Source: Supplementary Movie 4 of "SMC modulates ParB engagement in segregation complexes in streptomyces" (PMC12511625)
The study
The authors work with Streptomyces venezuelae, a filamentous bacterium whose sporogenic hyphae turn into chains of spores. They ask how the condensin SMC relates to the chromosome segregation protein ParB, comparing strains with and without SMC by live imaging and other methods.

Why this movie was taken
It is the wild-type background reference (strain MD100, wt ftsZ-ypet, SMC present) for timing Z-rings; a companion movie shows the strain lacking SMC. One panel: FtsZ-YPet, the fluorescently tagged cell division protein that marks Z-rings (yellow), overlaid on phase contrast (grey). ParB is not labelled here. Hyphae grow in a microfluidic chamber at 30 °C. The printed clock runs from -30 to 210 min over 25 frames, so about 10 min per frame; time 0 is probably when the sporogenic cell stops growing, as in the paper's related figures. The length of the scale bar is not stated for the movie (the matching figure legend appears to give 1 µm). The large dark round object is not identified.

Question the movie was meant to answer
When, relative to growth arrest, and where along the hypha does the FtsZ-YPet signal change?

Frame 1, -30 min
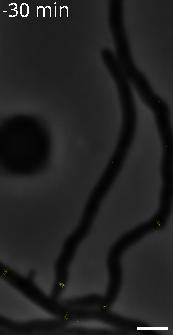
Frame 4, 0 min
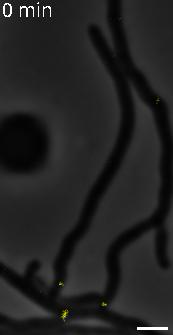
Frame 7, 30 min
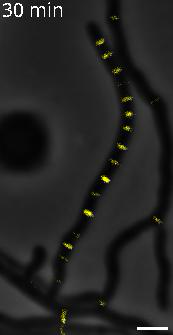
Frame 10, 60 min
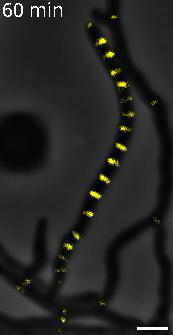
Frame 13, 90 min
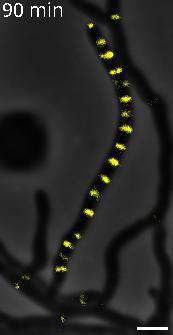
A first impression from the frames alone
Ladder assembles with an every-other-site strength pattern that flips between 20 and 30 min. Frames: at 30 min sites 9, 11, 13 and 15 are strong, while 10, 12, 14 and 16 are weak or nearly empty. At 20 min the even sites were relatively stronger: 10 was the brightest band and 16 outshone 15. Between 20 and 30 min the even sites drop and the odd ones rise. Traces of the alternation remain at 40 min, and 14 and 16 are still weak at 50 min. Inference: all sites may be marked early while neighbours compete for limited FtsZ, a lateral-inhibition-like stage before the pool grows enough to fill every site. Alternatives are alternating chromosome state along the hypha, or chance in about eight sites. The notes mention one such swap, not the pattern.

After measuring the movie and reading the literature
Neighbouring division rings may trade brightness
In one filament of a spore-forming bacterium the new division rings briefly looked strong and weak in turn, which may be chance; over longer times, in two of the four filaments measured, a ring that brightened tended to have a neighbour that dimmed, for reasons not tested.

When a Streptomyces hypha stops growing it lays down a ladder of FtsZ rings that will cut it into spores. The first reader saw the basal half of one wild-type ladder assemble with every second ring strong, and thought the pattern flipped between 20 and 30 min.

Tests that went against this come first. Neither other movie with FtsZ that I opened shows the alternation during assembly (0 of 2). The tip half of the same hypha does not alternate, and allowing for the choice of window the pattern is marginal (p=0.06 to 0.20). At 20 min only sites 10 and 16 stand out, so there is no true flip. The tests that would show a cause, raw z-stacks, SsgB, DNA label and FtsZ level, cannot be run on these files.

What is seen: at 30 min sites 9, 11, 13 and 15 are strong and their neighbours weak, and from 20 to 30 min all four odd sites rise and all four even sites fall while total signal rises. By 60 min the pattern has gone. An injected modest alternation is usually missed, so the non-repeats are weak evidence.

A sturdier signal came out of the check, chosen after seeing the data. Changes of adjacent rings between frames correlate at -0.30 over 20-180 min, and near zero two or three rings apart. The hypha without SMC gives -0.40 to -0.46 after 50 min by four measures, and none of 200 simulated ladders did. It is weak in Movie 1 and not significant in a second, short ladder of Movie 5 (p=0.34): clear in 2 of 4 ladders.

The coupling outlasts assembly, so a stage limited to a small early pool is not supported as stated. Whether protein passes between rings is untested. Focus acting on incomplete rings is the main rival: adjacent rings respond oppositely to sharpness, though removing its linear effect leaves -0.31 and -0.38.

The paper reports only ladder timing. Its 30 min still in Supplementary Fig. 5A shows the uneven ladder without comment; Supplementary Fig. 2 and Fig. 1 show the Movie 1 hypha, also without ring intensities. The nearest print is a suggestion in the SepH paper that FtsZ from failed sites may join neighbouring rings; a stage of mixed foci and rings is known in S. coelicolor. I found no report of opposite changes in adjacent rings. Raw stacks of many hyphae at 1-2 min intervals would settle it.

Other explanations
(1) Chance plus display cut-off: about 25% for the alternation. For: corrected p=0.06-0.20, 0 of 2 repeats. Against: 8 of 8 signs at 20-30 min. It does not account well for the change statistic.
(2) Focus acting on incomplete rings with patches on opposite faces: about 10-15% for the alternation, and the main rival for the change statistic. For: adjacent sites respond oppositely to phase sharpness (slope lag-1 -0.44 main, -0.70 Movie 5; -0.42 in the earlier form), although any neighbour anticorrelation gives this too; weak rings at 30-40 min are axially wider (r=-0.79, -0.84); sharpness jumps 8.7 to 14.3 at 10-20 min and 13.3 to 19.3 at 40-50 min. Against: regressing out sharpness leaves -0.31 (main) and -0.38 (Movie 5, p=0.0003); sharpness hardly changes at 20-30 min (14.3 to 13.1); no dominant odd/even mode (PC1 27%). Phase sharpness is a poor focus gauge, so this is not excluded.
(3) Window leakage, drift or migration: under 5%; tracked windows, peak height, background subtraction and synthetic ladders agree.
(4) Alternating chromosome state: untestable here, DNA is not labelled.

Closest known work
Nearest: PMC7968930 (opened, passages). S. venezuelae FtsZ-YPet kymographs and mean per-ring traces; suggests FtsZ that fails to form a ring in the sepH mutant may diffuse to neighbouring rings. Same idea; speculation about a mutant, with no neighbour correlation in the passages read. Left as new: the measured opposite changes of adjacent rings in 2 of 4 ladders. PMC8748795 (opened, passages): wild-type ladders form rapidly and near synchronously; unstable or migrating rings in mutants. PMC2625393 (opened, passages): in S. coelicolor a pre-ladder stage mixing foci and complete rings; static, no alternation. PMC9823044 (opened, passages): FtsZ phosphorylation and Z-ladders; cites Grantcharova 2005 on FtsZ assembly dynamics, which I could not find in the search and did not read, so it may hold relevant observations. PMC7078482 (abstract only): Bacillus without MinD cannot recycle FtsZ from polar rings.

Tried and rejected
Gain change and bleaching, saturation, window leakage and drift, alternating lateral side of patches (lateral centroid lag-1 +0.35 and +0.18 at 30-40 min). Linear focus regression does not remove the effect. Other results against a general rule: Movie 5 first-pass fixed windows at 130-180 min, while that ladder fades, give +0.16; Movie 1 frames 13-19 give -0.01; in Movie 5 the effect is uneven, with pairs from -1.11 to +0.02. Injection: the single-frame test finds a strong alternation (0.6) in 45% of 8-site and 76% of 16-site ladders but a modest one (0.3) in about 16%, so non-repeats are weak evidence. Late alternation (150-210 min; sites 2, 4, 6, 8 kept, 3, 5, 7 fading; all-site p=0.017, best-window p=0.27) was not pursued. A first tracked run at Movie 5 frames 5-9 gave undefined values; it was rerun in a check. Many statistics were tried and the change statistic was chosen after seeing the data; Movie 5 is the only clear repeat.

